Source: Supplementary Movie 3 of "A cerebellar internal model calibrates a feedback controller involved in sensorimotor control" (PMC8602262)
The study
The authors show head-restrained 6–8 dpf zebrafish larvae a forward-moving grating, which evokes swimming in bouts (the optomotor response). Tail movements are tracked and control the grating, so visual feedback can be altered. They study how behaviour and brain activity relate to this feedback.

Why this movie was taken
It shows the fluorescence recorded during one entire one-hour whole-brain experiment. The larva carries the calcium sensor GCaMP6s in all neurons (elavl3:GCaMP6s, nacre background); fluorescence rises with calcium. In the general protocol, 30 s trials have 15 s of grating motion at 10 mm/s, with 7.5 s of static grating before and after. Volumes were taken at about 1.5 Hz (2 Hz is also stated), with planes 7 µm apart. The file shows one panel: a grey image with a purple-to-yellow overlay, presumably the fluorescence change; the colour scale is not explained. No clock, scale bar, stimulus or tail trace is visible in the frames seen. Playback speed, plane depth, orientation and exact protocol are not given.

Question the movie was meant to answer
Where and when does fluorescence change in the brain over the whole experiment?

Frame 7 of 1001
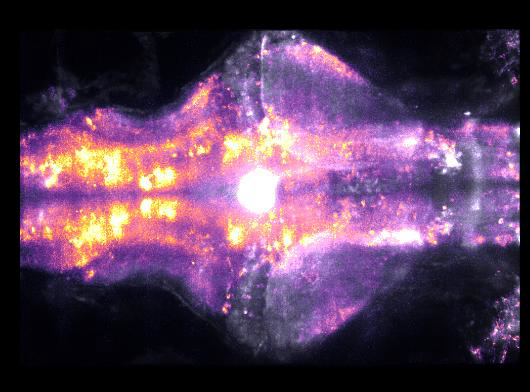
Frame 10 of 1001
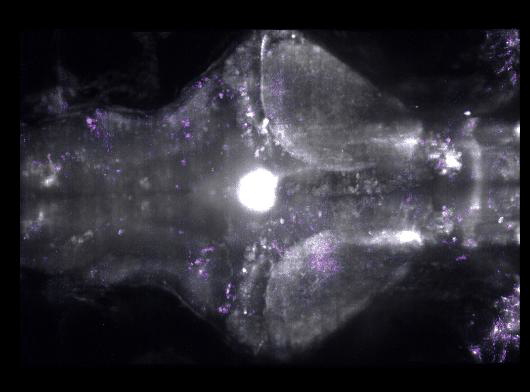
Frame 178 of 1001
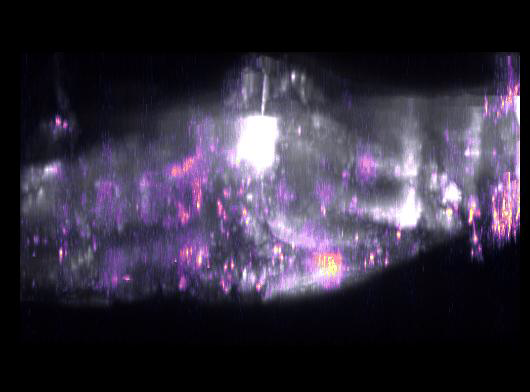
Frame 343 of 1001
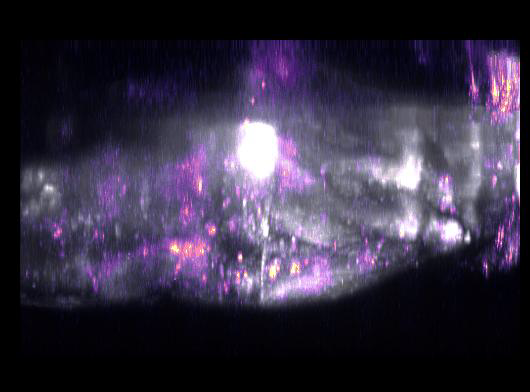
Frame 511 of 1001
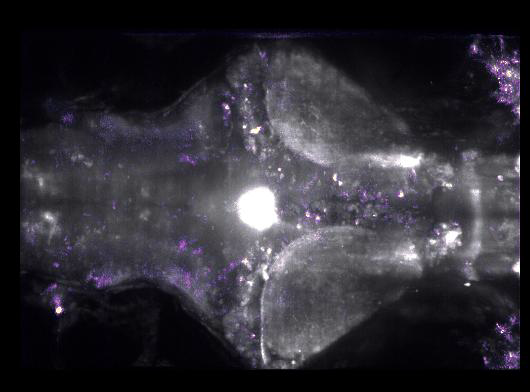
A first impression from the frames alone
One small medial hindbrain pair leads the burst and survives weak or failed trials. Seen: the same compact spot or mirror pair, at a constant rostrocaudal position, stands out in nearly every sampled episode (29, 58, 229, 314, 372, 429, 571, 657, 714, 771, 857, 914, 971). It is often the brightest element in side views. It is also visible when little else in the hindbrain is active: early in the inferred trial (29, 229, 429, 514) and at frame 457, inside the lapse, when grating motion is predicted. Established: medial hindbrain holds reticulospinal and premotor cells, and optomotor swimming is thought to need accumulated visual drive to cross a threshold. Inference: this group may carry the drive itself, or a low-threshold motor command, with surrounding clusters joining only above threshold. If so, the lapse would be failed recruitment downstream rather than loss of visual input. Very weak swimming would look similar.

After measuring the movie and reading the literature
Hindbrain spot pair active before swimming starts
In one larval zebrafish watching forward-moving stripes, two small mirror-image spots beside the hindbrain midline brightened about two seconds before most of the hindbrain, in roughly two thirds of the sampled trials, and stayed bright at moments when the hindbrain burst was weak.

Two limits come first. Movie 3 has no tail trace, so trials without swimming cannot be identified, and the claim that this pair is the one leader came out false.

Forward-moving stripes make a larval zebrafish swim only after a wait of seconds. Something must hold the visual drive meanwhile. The first reader saw a small mirror pair in the medial hindbrain that seemed to light first and to survive poor trials. That observation is real.

The movie turns once around the brain, and activity repeats every 8.337 frames, one 30 s trial. Samples fall at many trial phases, so folding recovers onset order. In the 2 s before the general hindbrain burst, the pair is brighter than both adjacent strips in 29 of 30 samples, and above its own resting limit in 21 of 30; other mid-hindbrain strips reach theirs in 3 to 8 of 30. The probable inferior olive does so in 22 of 30, equally early, and a blind search also finds a rostral midline spot and tectum/pretectum. In 20 samples with a weak burst, the pair is bright in 20 of 20, though neighbouring strips are often partly active too (15 and 9 of 20). At the same overall hindbrain brightness the pair reads 208 early, 331 in weak bursts, 136 in decay and 45 at rest, so it is not merely the most sensitive part of a common signal.

Movie 2 has unsaturated grey levels and a tail trace, for one trial. A spot at a matching position climbs from about 2 s after stripe onset, while the tail is still and the surrounding medial hindbrain flat, until the first bout at 4.5 s. This favours visual drive over a motor command. But its mirror spots are weak, it gains little during swimming, stronger early spots lie further forward, and the match is by position only.

I read the pair as visually driven cells that also take part in swimming (inference, 0.7). It is sometimes bright between trials (8 of 184 rest samples), so it is not purely visual. Whether it carries or integrates the drive, or whether weak trials are failed recruitment, is untested.

The source paper covers part of this: Fig. 3f plots medial sensory strips, and Methods report mixed cells. Its consistency map shows the mid-hindbrain as motor, and Fig. 7 treats it as premotor. Severi 2018 found mixed stimulus and swim clusters. What is left as new is a compact pair with this timing, in one fish. Raw volumes with tail traces, an atlas and ablation would decide.

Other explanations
1. Low-threshold motor command following faint swims (0.15). For: strips are partly active in weak samples; pair is active in some static-period bursts; Movie 3 has no tail trace. Against: the pair is not favoured in static bursts (twice the neighbours in 1 of 12); the Movie 2 spot rises with a flat tail (one trial).
2. Gain or display effect: larger fluorescence change crosses the colour scale first (0.07). For: overlay saturates in swimming. Against: at matched hindbrain level the pair is 208 early but 136 in decay and 45 at rest, so a fixed gain fails; Movie 2 grey levels are unsaturated. GCaMP decay may contribute to the decay comparison.
3. Eye-movement cells driven by optic flow (0.07, inference): position fits medial hindbrain; no eye trace, untested.
4. Projection artefact (<0.01): the pair follows a rigid path at all view angles.
The first reader's claim that it carries the drive and weak trials are failed downstream recruitment is untested; "one pair leads" holds only among mid-hindbrain strips tested, not for the brain.

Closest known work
PMC8602262 (source, opened): plots medial sensory strips and mixed sensory/bout rise; does not single out this pair.
PMC6134141 (Severi 2018, opened in passages; nearest other paper): hindbrain imaging in optomotor swimming finds stimulus, swim and mixed clusters, and a medial glycinergic stripe locked to swimming. Same: mixed stimulus/motor activity. Differs: passages read describe no compact midline pair leading by seconds or bright in weak trials. What is left as new is only that: a compact, repeated position and its timing in one fish.
PMC7618495 (opened in passages): reticulospinal imaging with forward gratings, tied to kinematics; candidate cells, no pre-bout visual rise found in passages read.
PMC8334359 (review, opened in passages): reticulospinal cells receive visual input from pretectum; predicts such cells.
PMC3674334 (opened in passages): left/right optomotor hindbrain imaging; not this pair.
PMC4436576 (abstract only): swim latency over 1.5 s. PMC10545542, PMC6936144 (abstracts only): candidate identities. Orger 2008 (PMC2894808) is closed to this tool, so prior description there cannot be excluded.

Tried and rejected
No repeated frames. Colour-map inversion dropped: overlay only roughly follows one map and saturates; RGB rise over running baseline used instead. First back-projection did not isolate the pair; subtracting rest from early frames did, ranking the pair first and second (193, 177), then a rostral midline spot (176) and the probable olive (164). My first statement that the pair is no stronger than neighbours in static-period bursts rested on two frames; all 12 were counted and the claim narrowed. Prediction of swimming from pair amplitude not attempted: about four samples per trial and clipping. Rhombomere and cell type not assigned.

